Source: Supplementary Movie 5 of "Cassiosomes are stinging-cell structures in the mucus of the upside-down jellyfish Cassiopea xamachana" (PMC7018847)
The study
The authors collect mucus released by lab-reared C. xamachana medusae and examine its contents with microscopy, microfluidic devices and molecular methods. They give the name cassiosomes to microscopic, irregularly shaped cellular bodies (about 100-550 µm across) found in the mucus.

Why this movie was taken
It is one of the assays in which potential prey is put together with cassiosomes in a confined space. Cassiosomes isolated from the mucus are in a single chamber of a microfluidic device (chambers 7 mm wide, 3 mm long, 400 µm tall), and two-day-old brine shrimp larvae (Artemia nauplii) are introduced. The device limits or slows the movement of cassiosomes so they can be watched. Single panel, light microscopy; no stain or fluorescent marker is mentioned for this movie. No clock or scale bar is visible in the first and last frames, and the frame interval is not stated; many frames in the file are repeats. The paper does not identify the thin curved thread or the dark curved line at the right edge.

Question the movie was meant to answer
How do the nauplii and the cassiosomes behave when confined together, and what, if anything, happens when they meet?

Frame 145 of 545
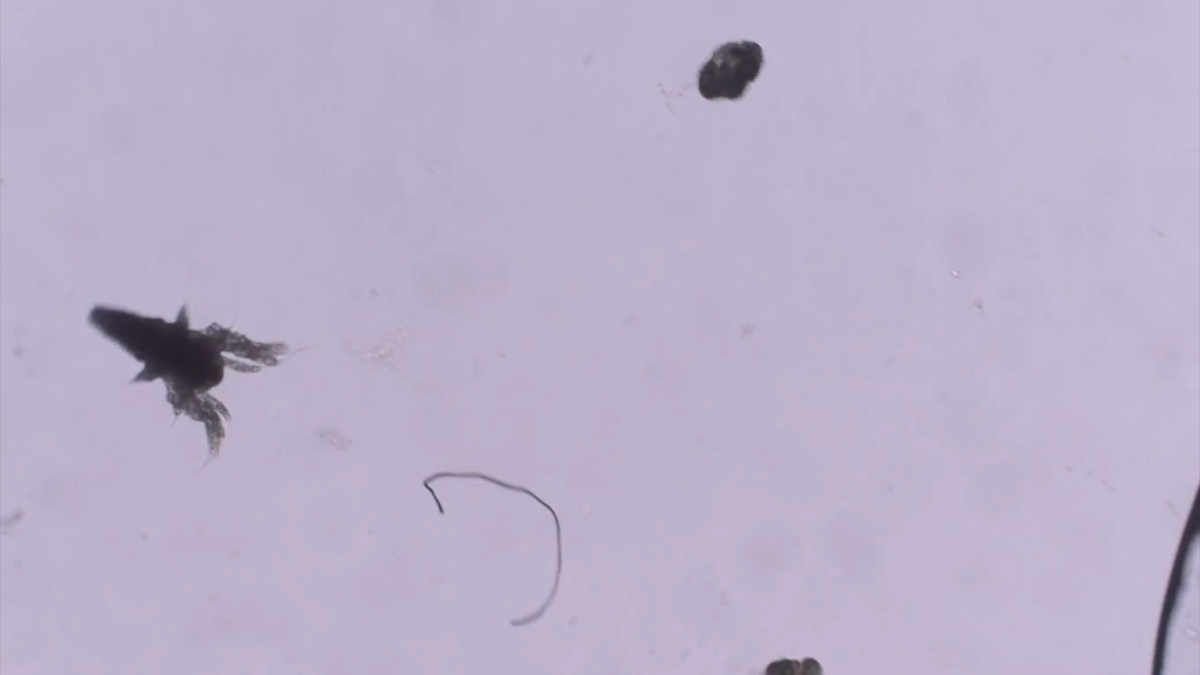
This chamber brings together a swimming crustacean larva and loose cellular bodies shed by a jellyfish, to test whether contact alone harms potential prey with no medusa present. The opening card gives the authors' claim for this clip, that brief contact at first does not subdue prey. The Artemia nauplius rows with its large second antennae, so its beat is a running readout of neuromuscular health. The cassiosomes are the compact, opaque, lobed bodies, one in open fluid and another partly out of view, the visible one about half the nauplius's length. From work on this species and a close relative, a cassiosome has an outer epithelium rich in stinging cells (nematocytes), moves by cilia, and surrounds a mesoglea core that may hold symbiotic algae (PMC10826341). None of those cells can be resolved here. Nematocysts are pressurised capsules that fire a venom-carrying tubule on suitable stimulation, so the hazard should act at very short range.

At present predator product and prey are apart: several body lengths of fluid separate the nauplius from the nearer cassiosome. The larva's paired antennae are spread forward from the head and its tapered trunk is straight, a posture compatible with a pause or part of a swimming stroke; one frame cannot show whether it, or either cassiosome, is moving. The test is whether the nauplius keeps rowing after it meets one. The curved thread remains unidentified, so I give it no role.

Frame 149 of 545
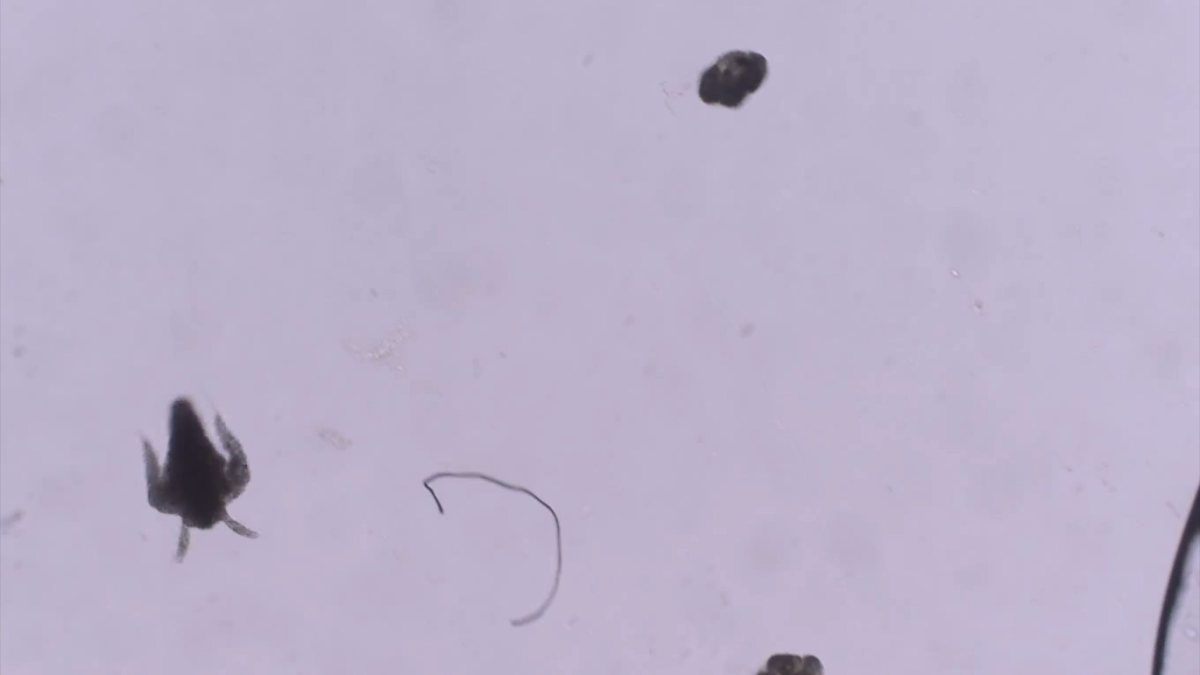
The nauplius is rowing, which settles the earlier uncertainty: its forward-spread antennae were at the start of a power stroke. The large second antennae swing out sideways and then fold back along the trunk, leaving the short first antennae projecting ahead of the head. Early in the stroke the body mainly turns; most of the head-first advance, roughly one body length, comes as the antennae complete their sweep. The heading changes by about 50 degrees, probably because the two sides push unequally or at slightly different times. Both antennae complete the sweep, so the muscles and their nervous control are working, a useful baseline before any contact.

The stroke carries the larva no closer to the nearer cassiosome, so this turn cannot be read as a response to a sting. That cassiosome rotates and shifts slightly while nearby specks stay put. Ciliary beating could do this, but fluid stirred by the larva is also possible.

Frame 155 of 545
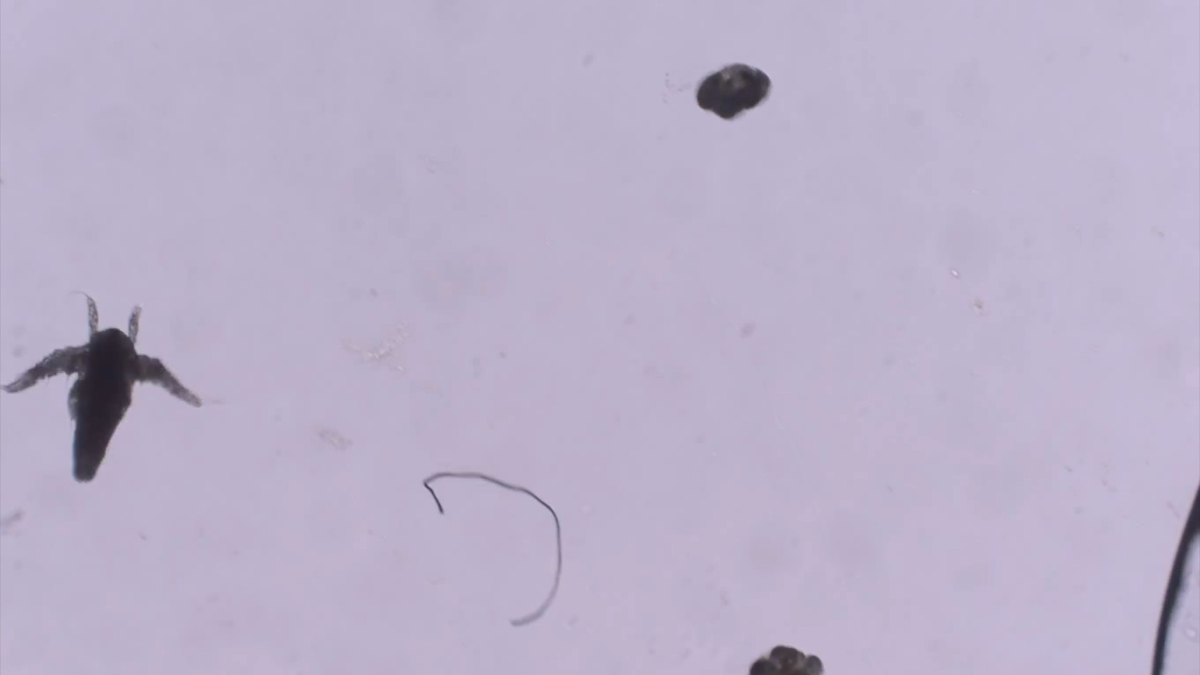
The nauplius is still swimming strongly and keeps changing course, with no cassiosome near enough to have stung it. It first advances and turns about 30 degrees with its second antennae folded beside the trunk, probably coasting or beginning recovery. By the next view it has nearly reversed its heading, and those antennae are again held out, angled backward, as in mid-stroke. Uneven rowing could drive such a turn, but the reversal itself was not captured. I take this to be the same larva; its longer, sharper trunk fits a body that has levelled out after being tilted in the chamber.

Both cassiosomes creep independently: the nearer one rotates further and drifts slightly toward the other, which moves farther into view and exposes more lobes. Nearby specks and the thread stay put, although they may be stuck to a surface. The opposing motions make self-propulsion by cilia more plausible than a shared current, but local flow remains possible.

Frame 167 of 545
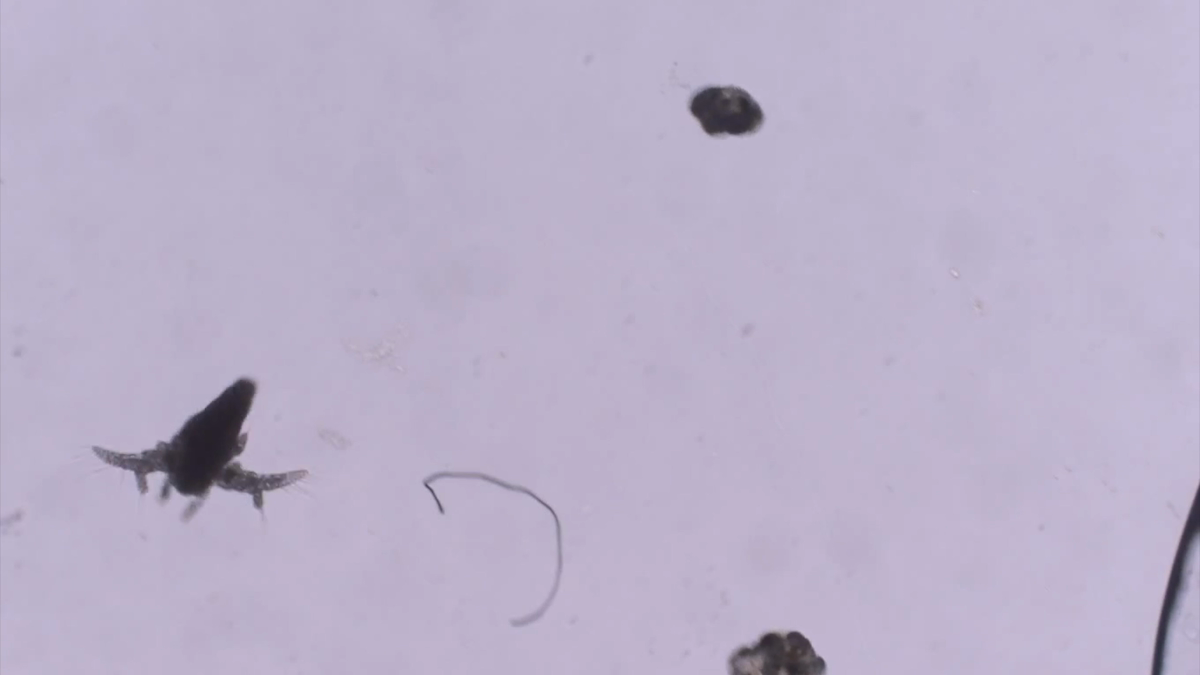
The nauplius completes one stroke, resets its oars and spins through about half a turn, still swimming freely and untouched. The second antennae finish folding back along the trunk as the larva edges forward. They next appear stretched ahead of the head, so a recovery stroke has occurred, and by the end they are spread sideways again with setae visible, fitting another power stroke. Most of the rotation, all in one direction, falls around this recovery. One antenna is bent while its partner reaches forward, so uneven drag on the two sides probably swings the body, much as I guessed for the earlier, uncaptured reversal. Intermediate strokes could have been missed.

The larva remains about four body lengths from both cassiosomes and now faces away from them, so this is no sign of envenomation. The cassiosomes keep creeping slowly and steadily, the nearer by about a quarter of its width. That smooth drift, unlike the larva's jerky rowing, favours ciliary propulsion, though slow flow is not excluded.

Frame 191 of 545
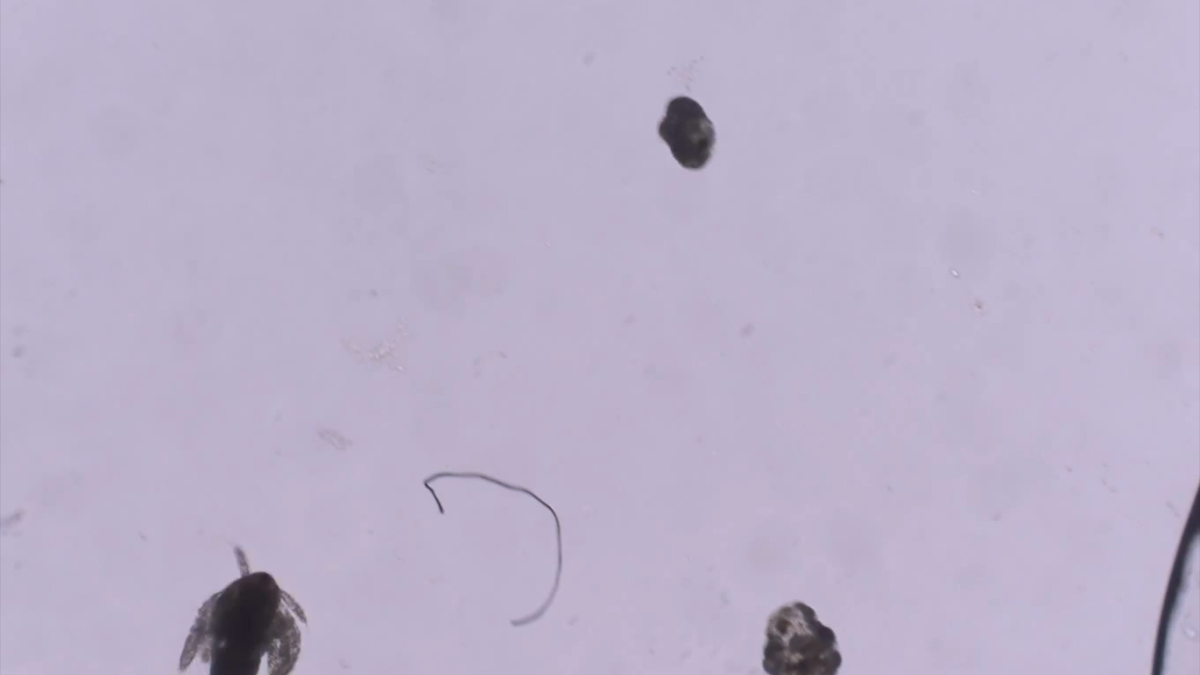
The nauplius keeps rowing and ranges beyond the field, still with no visible contact with a cassiosome. Its second antennae act unequally, one reaching forward while the other is held out to the side, and its heading swings one way and then back before it leaves. A nauplius then re-enters head first from the same margin, its large antennae folded back along the trunk as at the end of a power stroke. I take it to be the same animal, though more than one larva may be present. Its rowing still looks intact, but an encounter outside the view cannot be excluded.

The cassiosomes do not pause while the larva is out of sight: the more distant one rotates smoothly by about 50 to 60 degrees and drifts by over half its width, and the lobed one creeps the opposite way, further into view. This weakens stirring by the larva as the cause and favours ciliary propulsion, although the cilia remain unresolved and slow flow is still possible.

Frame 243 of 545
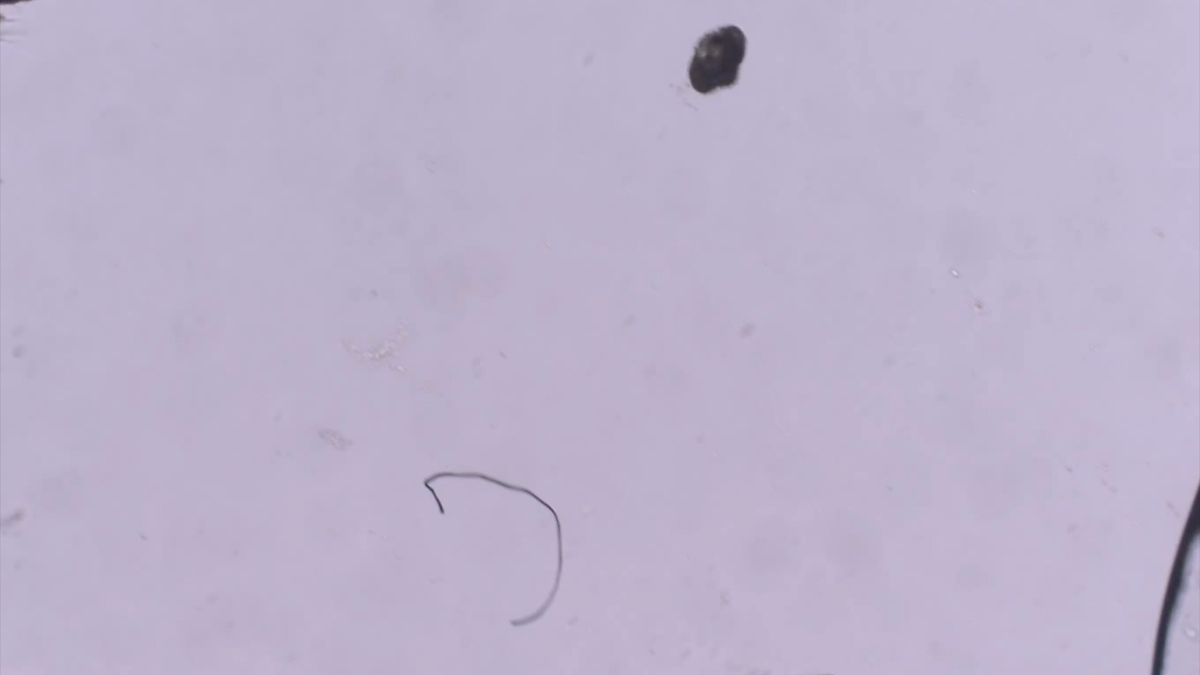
The nauplius rows almost into a cassiosome, the nearest approach so far, and then swims away. It first turns back out of view; a larva then returns head first past the lobed cassiosome, crosses the thread and heads for the isolated one with its second antennae spread. The tip of one first antenna comes within about a seventh of that cassiosome's length. By the next distinct view the larva has travelled more than a body length and only its trunk tip remains at the far margin, so the approach did not stop its rowing at once.

Over that step the cassiosome jumps by more than half its length and turns by roughly 85 degrees, then shifts in shrinking steps before returning to slow turning. This timing fits fluid pushed by the larva's stroke, so my preference for cilia applies to the slow motion only. A brief touch between views could equally explain it, and may be the "brief contact" of the opening card, but none is resolved and I infer no sting.

The other cassiosome reverses its earlier creep and leaves view, still turning gradually. The thread does not bend as the larva crosses, so it probably lies at another depth or is stuck down.

An appendage-like tip appears in a far corner while the larva is in full view, so more than one nauplius is probably present. The setose limb that shows at the margin at the end therefore cannot confirm that the passing larva is unharmed.

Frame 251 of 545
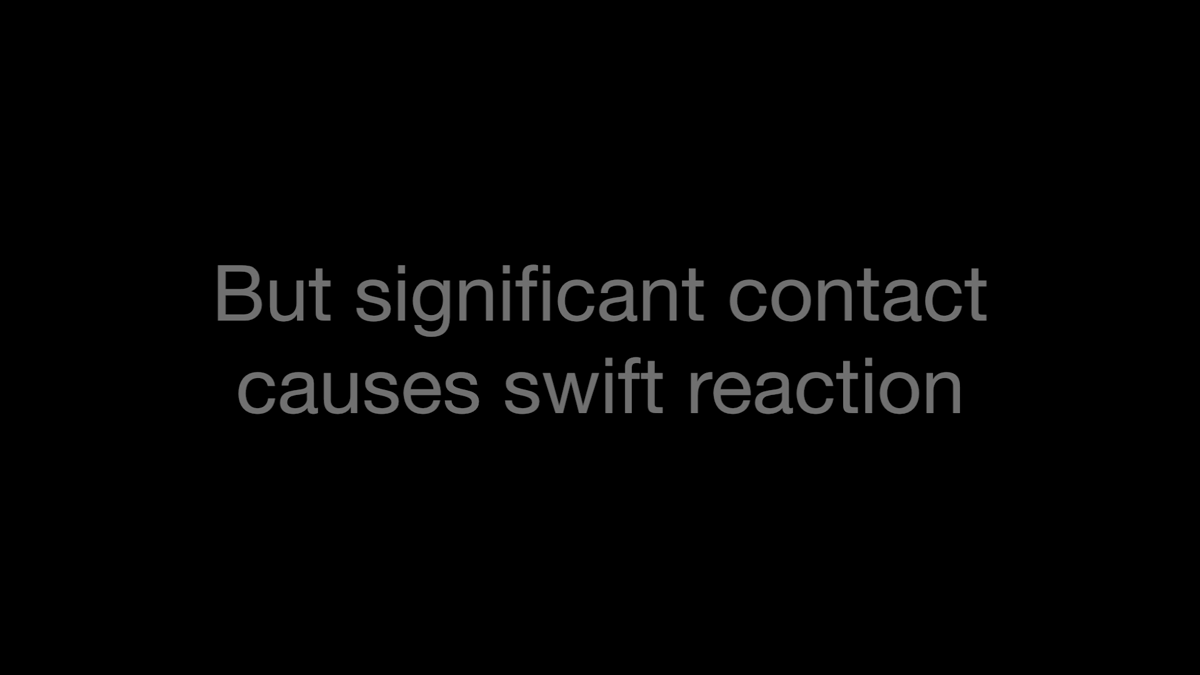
The first sequence ends with the remaining cassiosome still creeping and turning very slightly, now with no larva in view. The setose limb at the margin has gone, so at least one nauplius may have moved off, but its condition is unknown. The cassiosome's shift is small, in keeping with the slow drift I attributed to cilia. No contact was resolved in this sequence, although the close approach leaves room for a brief touch. It therefore serves as a baseline only in part: the approaching larva swam off vigorously, but it then left view, so a delayed effect would have been missed.

The title card now states that "significant contact causes swift reaction". That is the authors' claim and has not yet been shown; it also does not say which partner reacts. The claim would fit nematocyst biology: in a sea anemone, discharge needs touch combined with prey chemicals (PMC7250568), and in Hydra it is complete within milliseconds (PMC9205923). A firmer contact would probably engage more nematocytes and deliver more venom than a glancing one. The next clip may show different individuals, so the larva's rowing must be judged afresh.

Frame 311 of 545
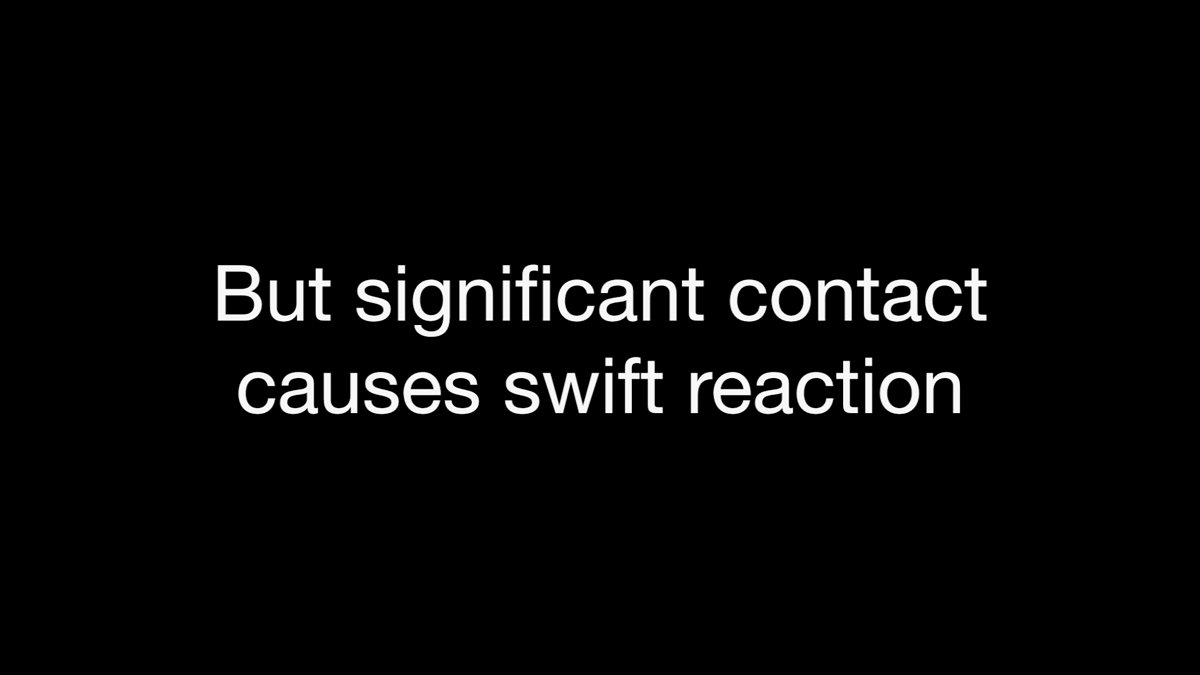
Neither the nauplius nor the cassiosomes are in view, because the authors' title card fills the whole interval. It adds no evidence about the animals, and the time it takes up should not be counted as time the larva spent exposed to cassiosomes.

What the next clip has to separate is two kinds of "swift reaction". A larva that is merely bumped would probably jerk or turn and then go back to regular, paired antennal strokes. A stung larva should instead lose coordination, with spasms, weak or one-sided strokes, then stillness, since cnidarian venoms commonly contain toxins that disturb ion channels or punch pores in the membranes of nerve and muscle. Sticking to the cassiosome would be a third possibility, because discharged tubules can tether prey, and a tethered larva could keep beating its antennae without getting anywhere.

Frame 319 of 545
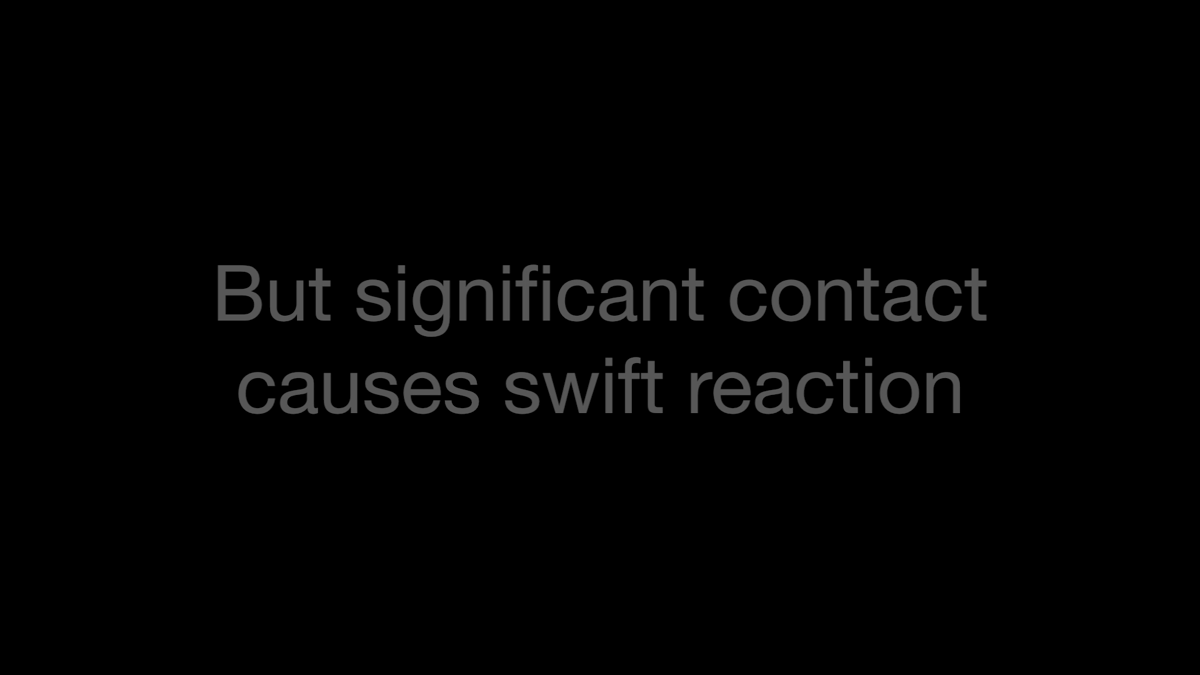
No nauplius or cassiosome is visible while the title card fades out, so the state of the system is unknown over this interval, and the idea that contact harms the larva remains untested here.

When the animals return, the first thing to establish is whether the larva is still rowing with both second antennae before it touches a cassiosome. If the clip opens with the two already together, the onset of any reaction will be missing, and a still larva could have been stung earlier or weakened by confinement. Delay would also be informative: nematocyst discharge takes milliseconds, but venom must then enter through the thin larval cuticle and reach nerve or muscle, so loss of rowing would probably trail the touch. The frame interval is not stated, so that lag could be ordered but not timed.

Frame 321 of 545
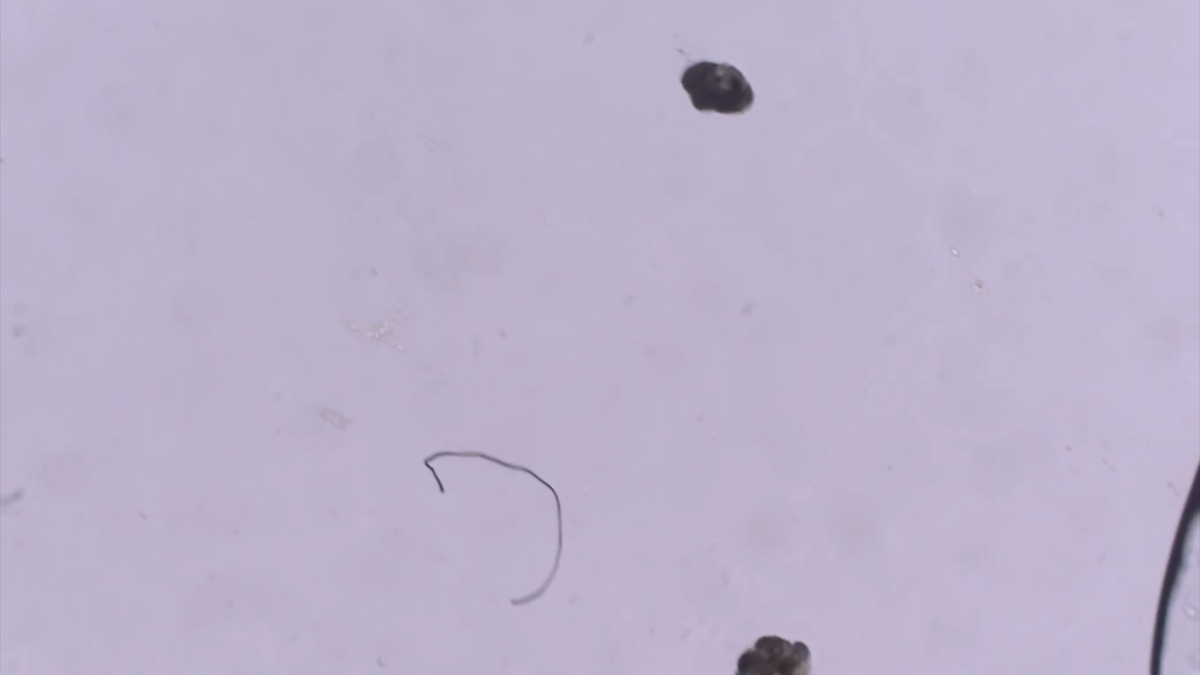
The second clip opens before any encounter: two cassiosomes sit apart with no nauplius in view, so the larva's condition cannot yet be judged. The unidentified thread keeps its earlier shape, which suggests this is the same chamber as before. That makes the first sequence a more direct baseline than I expected, although the time between clips is unknown and any larva that arrives may already have met a cassiosome out of view.

One cassiosome is wholly visible in open fluid, compact and opaque; the other shows only its rounded lobes at the margin. The isolated one is probably the same individual as before, since it has the same outline and the same faint wisp trailing from one end. That wisp was there throughout the first sequence and turned with the body, so it is not a response to the contact still to come. It could be mucus, debris or an already discharged nematocyst tubule, and this magnification cannot tell which. One view cannot show whether either cassiosome is moving.

